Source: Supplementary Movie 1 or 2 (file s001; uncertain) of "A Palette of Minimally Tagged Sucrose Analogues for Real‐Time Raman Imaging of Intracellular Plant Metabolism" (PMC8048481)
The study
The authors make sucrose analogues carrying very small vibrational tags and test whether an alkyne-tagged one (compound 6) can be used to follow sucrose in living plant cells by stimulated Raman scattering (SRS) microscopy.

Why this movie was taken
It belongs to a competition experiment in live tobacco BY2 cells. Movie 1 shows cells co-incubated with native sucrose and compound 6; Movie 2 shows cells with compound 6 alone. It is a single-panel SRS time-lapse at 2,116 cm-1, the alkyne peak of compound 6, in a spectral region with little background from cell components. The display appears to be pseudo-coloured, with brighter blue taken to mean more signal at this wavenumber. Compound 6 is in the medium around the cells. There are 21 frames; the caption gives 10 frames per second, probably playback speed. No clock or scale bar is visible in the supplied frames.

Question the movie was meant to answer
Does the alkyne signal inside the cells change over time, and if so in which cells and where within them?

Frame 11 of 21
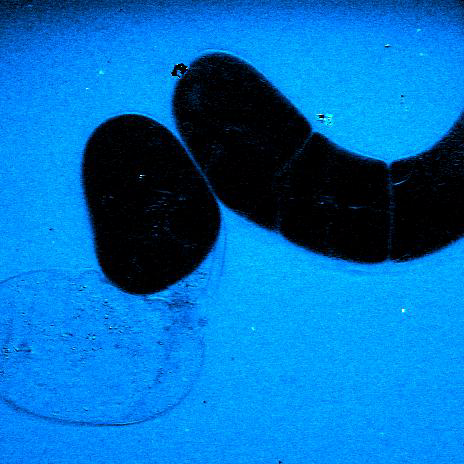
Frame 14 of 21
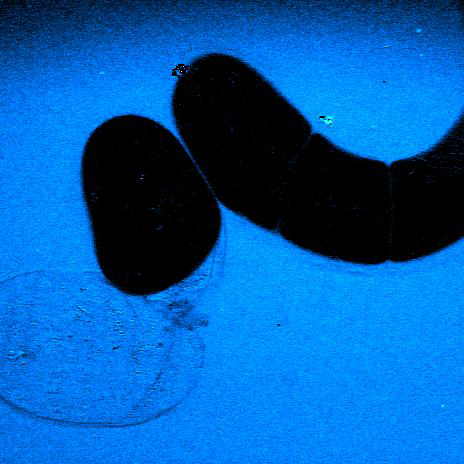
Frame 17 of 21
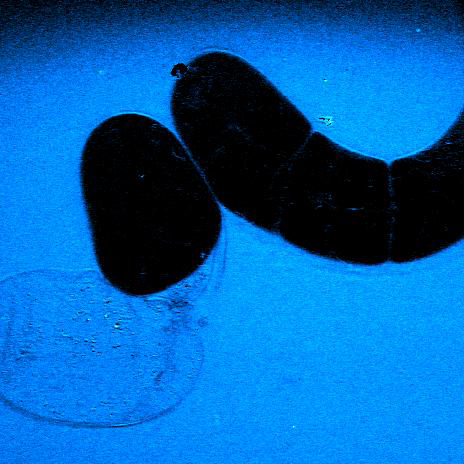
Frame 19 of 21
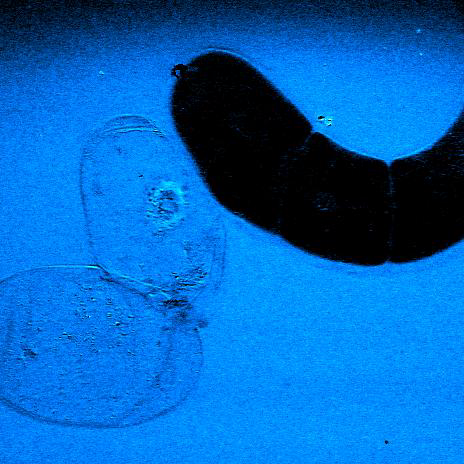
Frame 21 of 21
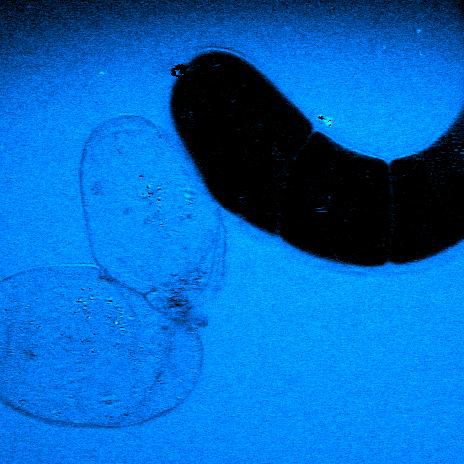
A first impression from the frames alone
At frame 18 a half-failed membrane still holds a sharp concentration step while its protoplast shrinks. Seen: the cell is dark at frame 17, holds about a fifth of the medium's displayed brightness at frame 18, and matches it at frame 19. At frame 18 the signal is spread through the interior but steps up sharply at the protoplast border, which has drawn back from the wall at both ends. Known: small sugars diffuse across a cell-sized distance in seconds or less. Inference: entry was limited by a leaky membrane, not by diffusion inside, so the plasma membrane was permeable to a sucrose-sized molecule before it was fully open, and the tonoplast was already failing. This intermediate state would let membrane permeability be measured from the tagged sugar itself.

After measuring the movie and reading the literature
A dying plant cell caught part-way through leaking
In one frame, a tobacco cell that had kept out a tagged sugar holds about a sixth of the outside level almost evenly inside a shrunken cell body, and one frame later it matches the outside, as expected if leaky membranes rather than slow spreading inside set the pace of entry.

Two tests the staged-leak idea needs could not be run: there is no marker for either membrane, and the true frame interval is unknown. What follows is limited by that, and by numbers: two cells fill in this movie, and only one is caught shrunken and part-filled, in one frame.

A living plant cell keeps sucrose out of its large vacuole with the plasma membrane and the tonoplast. The separate cell is black until frame 17. Its core holds 0.172 of the medium level at frame 18 and 0.992 at frame 19. At frame 18 its protoplast edge has moved inward by 11 px at the top and 8 px at the bottom. Neighbouring chain cells do not change. A common average of frames 17 and 19 cannot reproduce this, because the top gap has made 60-68% of its change while the deep core has made 10-23%.

What limited entry? If diffusion inside were limiting, a cell this shape with the same mean would be nearly empty at its centre: 0.013 expected at 48-52 px deep, against 0.165 observed. The second filling cell agrees: it is flat inside, steps at its border, and fills as one exponential with tau 1.39 frames. So barrier-limited entry holds in 2 of 2 filling cells.

Was the membrane part-open before it was fully open? That is weaker. With back-to-back scans a single constant permeability predicts a bottom fuller than the top; the reverse is seen, 0.254 at the top and 0.129 at the bottom. With a long pause between scans, one rapid opening becomes nearly compatible. The second cell needs only one rate and shows no clear retraction while filling. I put two stages at about 35%. The top-high tilt and wide rim also mean the signal is not perfectly even and the border step not perfectly sharp.

Tonoplast failure is inferred from signal across a mostly vacuolar interior and a dimmer nuclear region. Death rather than transport is inferred from retraction and quick equilibration; its cause is untested.

The paper shows this recording in Fig. S9b as compound 6 alone, making it Supplementary Movie 2, and calls it vacuolar accumulation. It omits frame 18; Fig. 4c plots other intermediate levels as uptake. Its propidium iodide check was on other cells. Membrane rupture with protoplast shrinkage is a known form of plant cell death. What is new is the direct tagged-sugar view of one intermediate moment. No cell fills in the other movie, so it cannot test this.

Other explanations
1) Frame 18 as an average of frames 17 and 19, about 5-10%. Against: weights are 0.60-0.68 at 2-6 px inside the top edge but 0.10-0.23 deeper than 20 px, and the border moved. An average involving an unseen shrunken dark state is not excluded.
2) One rapid opening at constant permeability, caught early, about 35%. For: compatible with 0.98 next frame if there is a long gap between scans. Against: opposite top-to-bottom trend. Still barrier-limited; removes only the two-stage claim.
3) Local entry at the upper detached end followed by spreading, about 15%. For: top-high tilt and wide bright rim at the top. Against: flat depth profile.
4) Signal only in cytoplasm above and below an intact vacuole, about 10-15%. Against: flat interior; nuclear region dimmer (16.9 against 23.4). No marker.
5) Subtraction or refractive artefact, about 10%. For: off-resonance images are subtracted, and fringes occur at the moving wall. Against: chain cells unchanged; frame 19 reaches medium level.
6) Transporter uptake, the paper's reading, about 10% for this cell. Barrier-limited filling alone does not exclude it. Against: retraction and rapid equilibration. For: no cytotoxicity by propidium iodide, on other cells.
7) Photodamage, osmotic stress or spontaneous death as cause: cannot be separated.
Rivals 2 and 3 overlap with the kept claim, so these do not sum to 100%.

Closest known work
Nearest: PMC8048481 (source, opened): same cells and recording, before and after filling plus levels over time; read as uptake. Left as new: the frame 18 state, its flat profile with retraction, and the exponential filling of the neighbour.
- PMC7604285 (opened in part): review; plant necrosis has early plasma-membrane rupture and protoplast shrinkage. Same kind of event; no small-sugar entry or graded permeability in the passages read.
- PMC3466136 (opened in part): lace plant programmed death, tonoplast rupture about 20 min before plasma-membrane collapse. Staged failure, different trigger and timescale, no tagged sugar.
- PMC4942495 (opened in part): dye entry after laser disruption of animal cells, analysed with an exponential model. Same measuring idea; different cells and probe.
- PMC10304857 (opened in part): coherent Raman imaging of DMSO entering shoot tips. Similar method; permeant solute, not membrane failure.
- PMC4208781 (abstract only): photodamage in coherent Raman and multiphoton imaging.

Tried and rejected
- Diffusion-limited filling: rejected in two dimensions.
- Single-weight mixture of frames 17 and 19: rejected. A crude whole-box mixture gave R2 0.87, favouring the mixture on its face, but it mainly reflects medium against cell.
- Constant permeability with back-to-back scans: rejected in sign and size; with a long gap between scans it could not be rejected, so the two-stage claim was lowered.
- Retraction in the lower-left cell during filling: looked for, not clearly found.
- A slow leak before frame 18: the fraction of non-zero core pixels was 0.08-0.45 over frames 10-17 with no steady rise, then 0.99. Black clipping would hide a very small leak.
- Change in medium brightness: medium left of the cells dims about 10% at frame 18, too little to explain the interior signal.
- My first mask merged the cell with the chain; its pooled core and depth values are not used. Its left/top edge profiles are.
- Searches for staged failure in BY2 cells and for photodamage found no report of this event; they cover titles and abstracts of open papers only.

